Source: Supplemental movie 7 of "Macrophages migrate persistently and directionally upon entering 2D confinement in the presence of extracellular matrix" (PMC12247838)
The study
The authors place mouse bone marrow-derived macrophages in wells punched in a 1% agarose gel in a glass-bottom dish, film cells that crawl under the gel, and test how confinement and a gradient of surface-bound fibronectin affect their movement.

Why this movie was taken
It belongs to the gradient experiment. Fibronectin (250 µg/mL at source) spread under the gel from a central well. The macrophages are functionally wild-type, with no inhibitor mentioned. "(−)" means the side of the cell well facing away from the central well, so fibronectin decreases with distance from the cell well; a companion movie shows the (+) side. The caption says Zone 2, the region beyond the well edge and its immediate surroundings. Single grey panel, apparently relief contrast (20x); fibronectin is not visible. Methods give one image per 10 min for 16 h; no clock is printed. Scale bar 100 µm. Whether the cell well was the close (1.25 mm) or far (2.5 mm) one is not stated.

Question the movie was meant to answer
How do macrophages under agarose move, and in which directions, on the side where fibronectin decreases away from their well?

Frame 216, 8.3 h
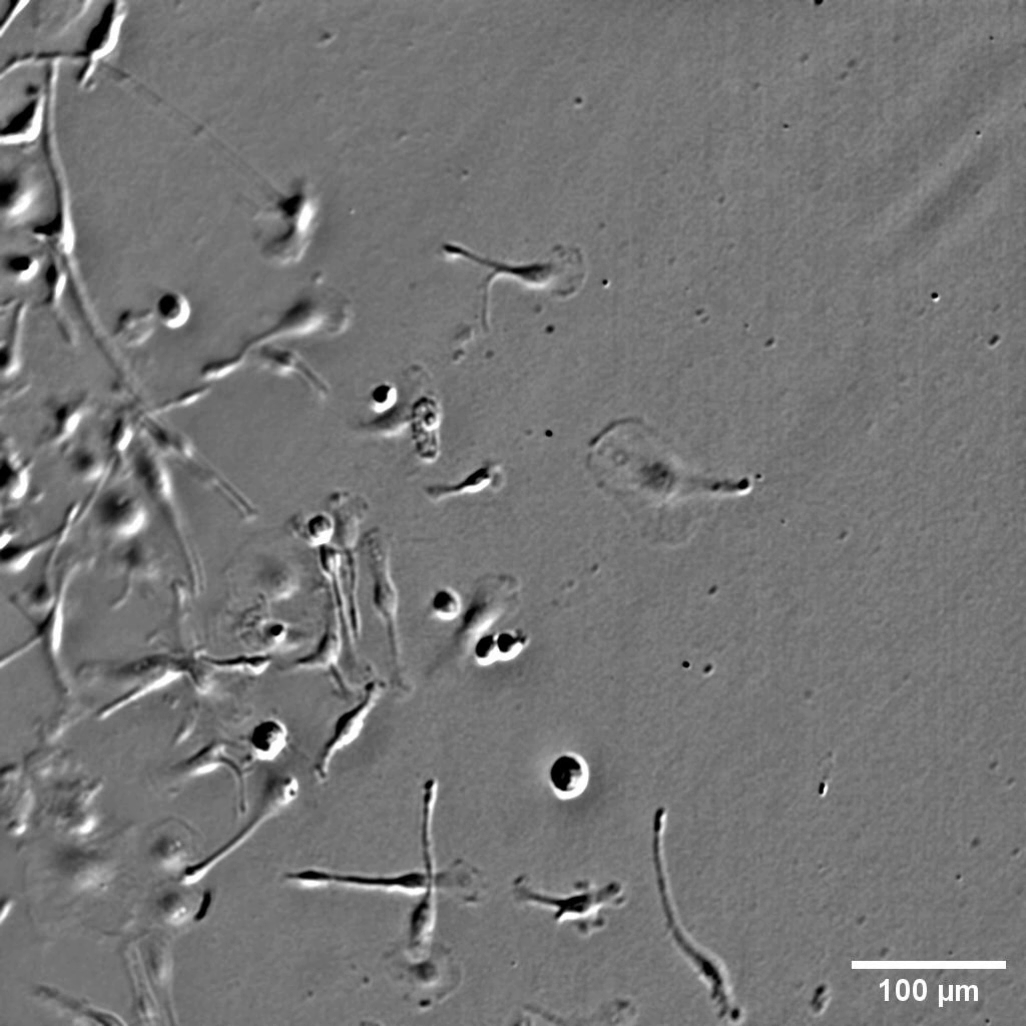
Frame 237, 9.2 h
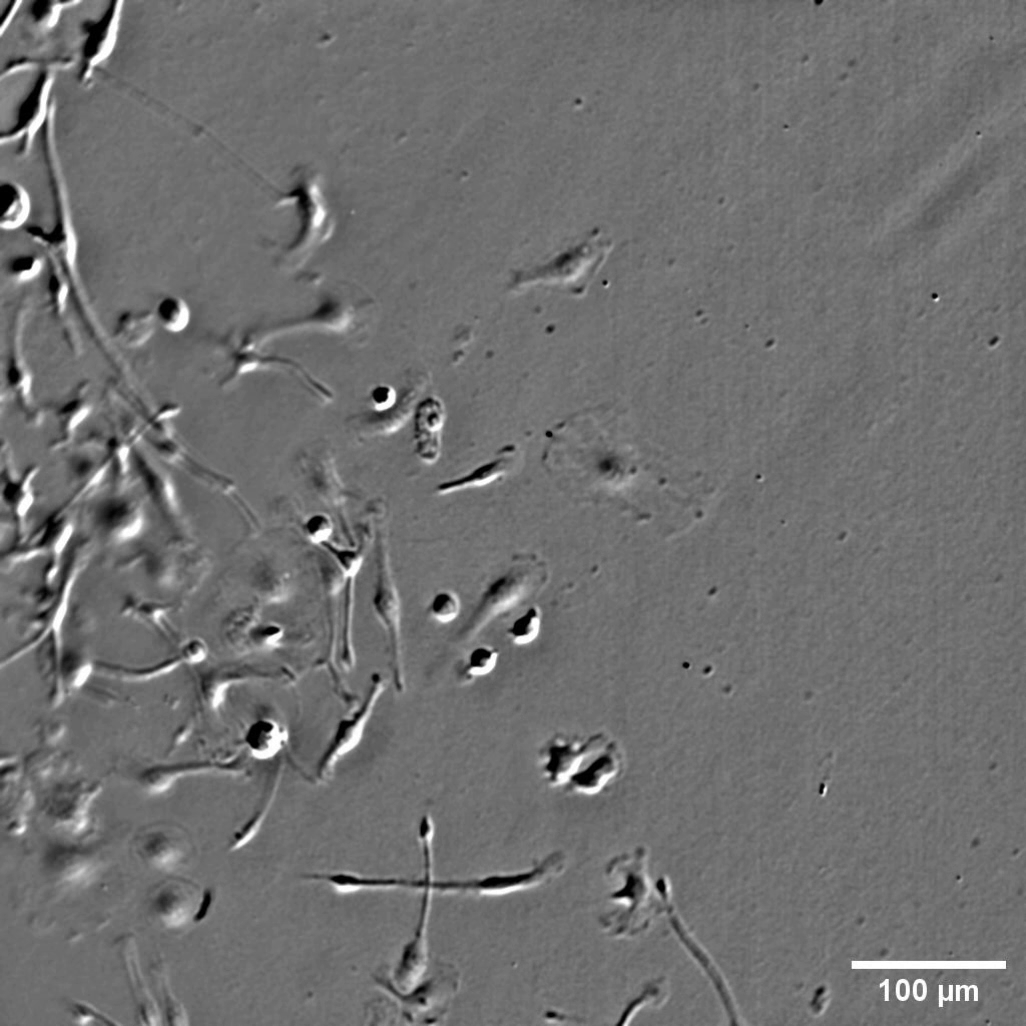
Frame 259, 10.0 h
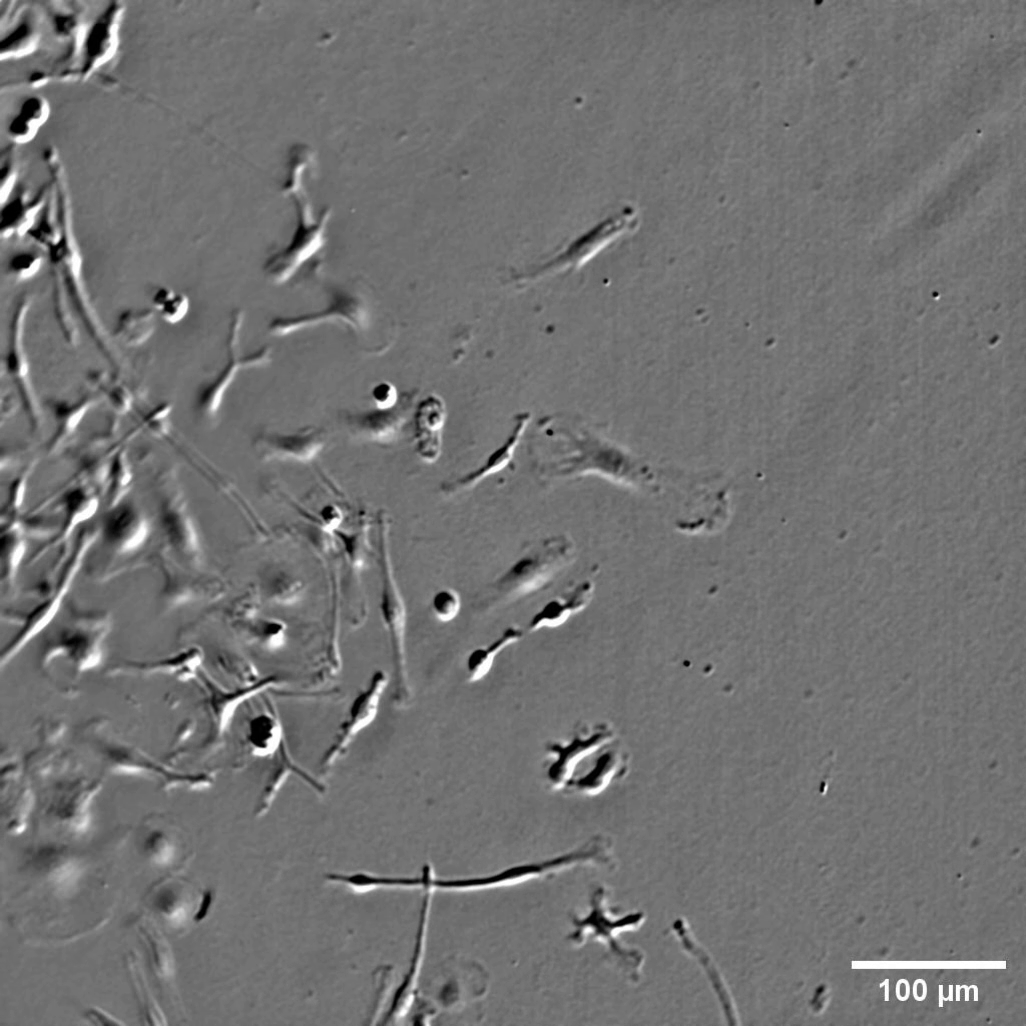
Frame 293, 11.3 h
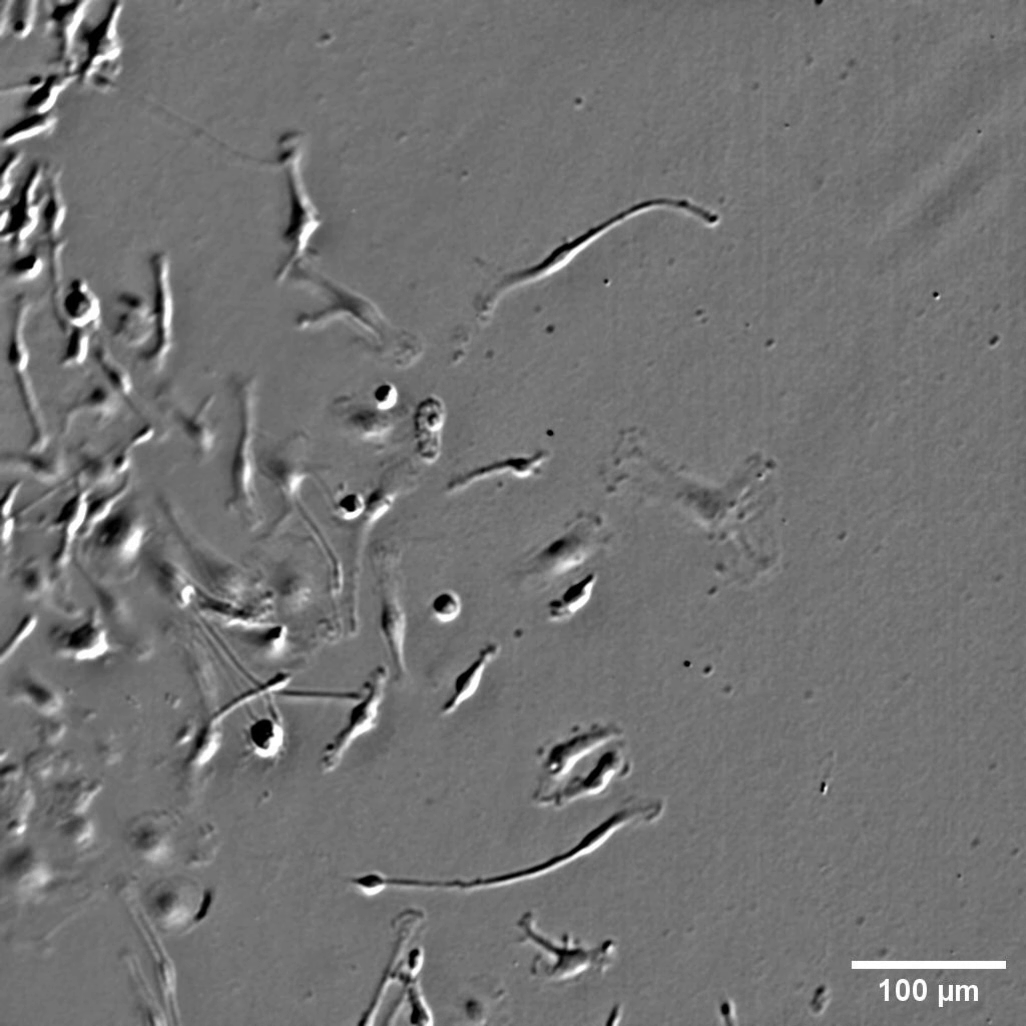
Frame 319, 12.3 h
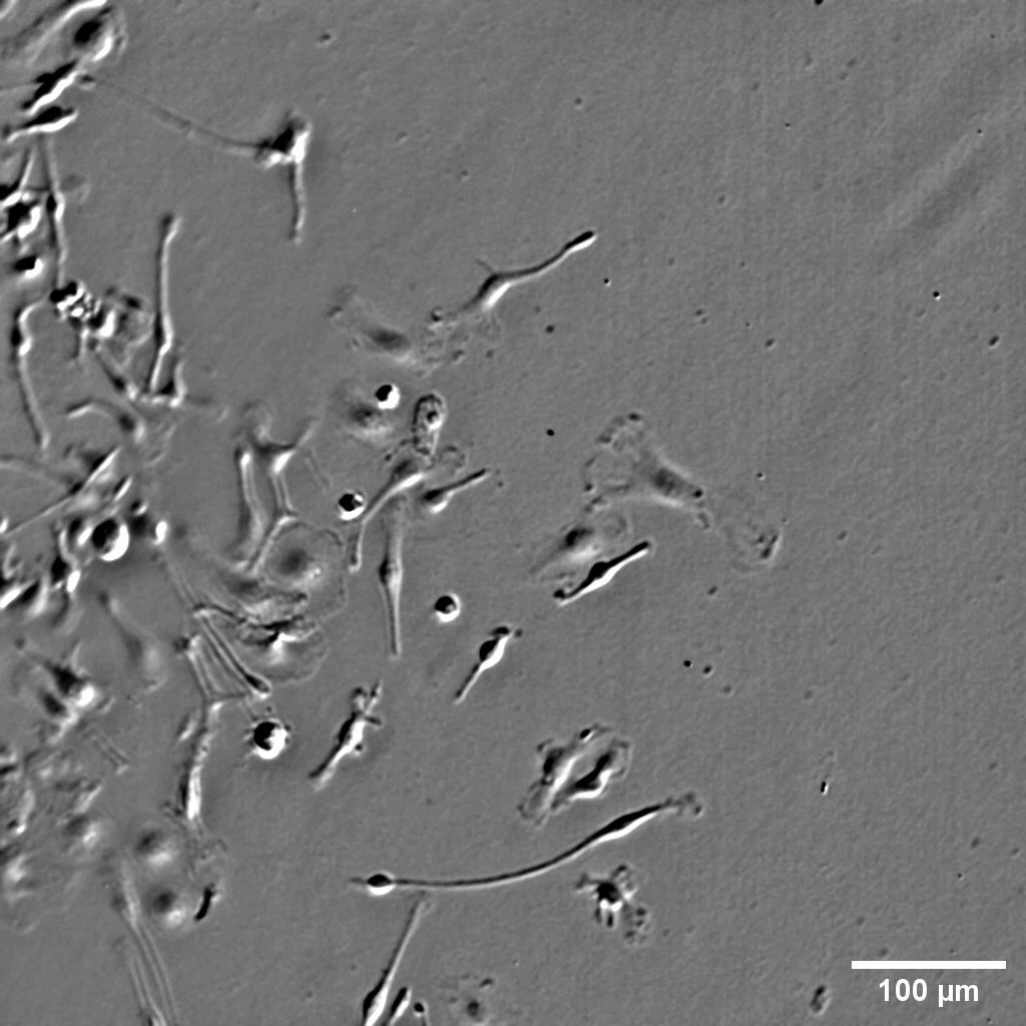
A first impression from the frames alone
A macrophage appears to haul a long-stationary round body about 25 µm, with slight recoil. Seen: a small round body stays almost in place from about 2 h to 9.6 h. A branched macrophage presses arms against it from about 8 h. Between 9.6 and 10.5 h the body shifts roughly 25 µm, then slips back a few micrometres by 11 h and stays. Two other round bodies nearby do not move, so stage drift is excluded. Inference: the macrophage probably transmits integrin or phagocytic-receptor traction to an attached dead or arrested cell, and the slip back suggests elastic release. Macrophages may thus remodel obstacles under the roof rather than only squeeze past them.

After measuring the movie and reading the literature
A round cell is shifted during macrophage contact
Under the gel, one rounded cell that had stayed nearly still for hours moved about 25 micrometres in under an hour while crawling macrophages touched it, but the film does not show whether they pulled it, pushed it or carried it, or whether it crawled by itself.

The mechanism could not be tested: there is no death marker, no force probe, and only one image per 10 min. The one available test, whether the body is reeled in along an arm, did not support it.

The movement itself is real, but it is one event: 1 of 5 tracked compact bodies. A rounded cell near the crowd edge takes on its refractile form between about 1 and 2.5 h, then creeps about 8 µm in 6.7 h. Between 9.67 and 10.50 h it travels about 29 µm right and slightly up. It slides back about 9 µm over 20 min, recovers about 5 µm, and stays within a few µm to the end. Three other round bodies and a granular one range no more than 3.3 µm per axis over the same window, so stage drift is excluded. Because 416 frames hold 97 distinct images, only about ten time points cover the event.

A branched macrophage lies against the body from about 8 h to about 11 h. The fast move falls inside that contact, which favours displacement by neighbours. Several measurements speak against simple hauling. The contact lasted over 1.5 h before the move. While the body moves 21 µm the soma ends only 4 µm from its start. Their separation goes 41, 36, 35, 40, 29, 28 pixels, and the body arcs to the soma's far side. When the soma itself then jumps about 26 µm, the body hardly moves. Processes of at least two other cells end nearby, so another cell may pull, or the body may be pushed or carried. Its dark core shrinks by about a third in transit and recovers: squeezing, overlap, or a live cell crawling. The slide back cannot be read as elastic recoil.

The wider claim that macrophages clear obstacles is not supported. Two of two other bodies seen touched or crossed by cells for hours stay put, and none of six particles in two other movies was shown to be moved by cells. One cell on uniform fibronectin trails a refractile knob for about 350 µm, but this may be its own rear.

The text read, keyword search, Figs 1-3 and supplement page 3 do not mention the event; other supplement pages were not viewed. Macrophages dislodging attached bacteria is described in an abstract; no outside paper was opened. This is a single confirmed anecdote with an open cause. Membrane and death markers imaged every minute would separate pulling, pushing and crawling.

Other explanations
1. The round body is a live cell that crawls, about 25%. For: slow creep beforehand; core area and outline change during the move; other cells here round up, divide and respread. Against: no lamella resolved; near-static before and after; the move falls within the contact period.

2. Pushed, rolled or carried on a process rather than pulled: a sub-case of passive displacement, about as likely as pulling. For: the arc around the soma; a long process passing under or beside the body at f246-f267. Against: no pushing front resolved.

3. Tracking swap between two bodies, about 5%. For: ambiguity at f280-f284 (NCC 0.75-0.82). Against: a single body in every distinct image; steps of 8.1 µm or less.

4. Stage drift, focus or video artefact, under 2%: four references stable in the window. Partial overlap could still bias the position by a few µm.

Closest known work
No paper other than the source (PMC12247838) was opened, so the novelty verdict rests on abstracts and is weak.
- PMC12247838 (opened): same movie and cells; reports migration direction and statistics, not displaced bodies. What is left is this single displacement event.
- PMC3791455 (not opened; abstract): macrophages detach surface-bound E. coli by filopodial hook and lamellipodial shovel. Same: mechanically moves an attached target. Differs: bacteria, not a cell-sized body; no agarose roof.
- PMC8963880 (not opened; abstract; cited by the source): macrophage networks, haptokinesis and removal of dead material. Differs: no hauling in the abstract opening.
- PMC9674339 (not opened; abstract): zebrafish microglia engulf apoptotic neurons. Differs: brain, real engulfment.
- Kress et al. 2007, filopodia as pulling phagocytic tentacles: from memory, not found in search, a lead only.

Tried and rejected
- First references R2, R3 and R4 were mis-seeded and jumped between objects; re-seeded, they are stable in the event window.
- Loading other movies ran out of memory; redone.
- Stage drift rejected.
- Simple reeling-in tested with soma-to-body distance: not monotonic, and the body passes to the soma's far side.
- Media-3 tail knob considered as a repeat and not accepted: it begins as a thickened tail.
- No particle shown to be moved by cells in media-4 or media-6.

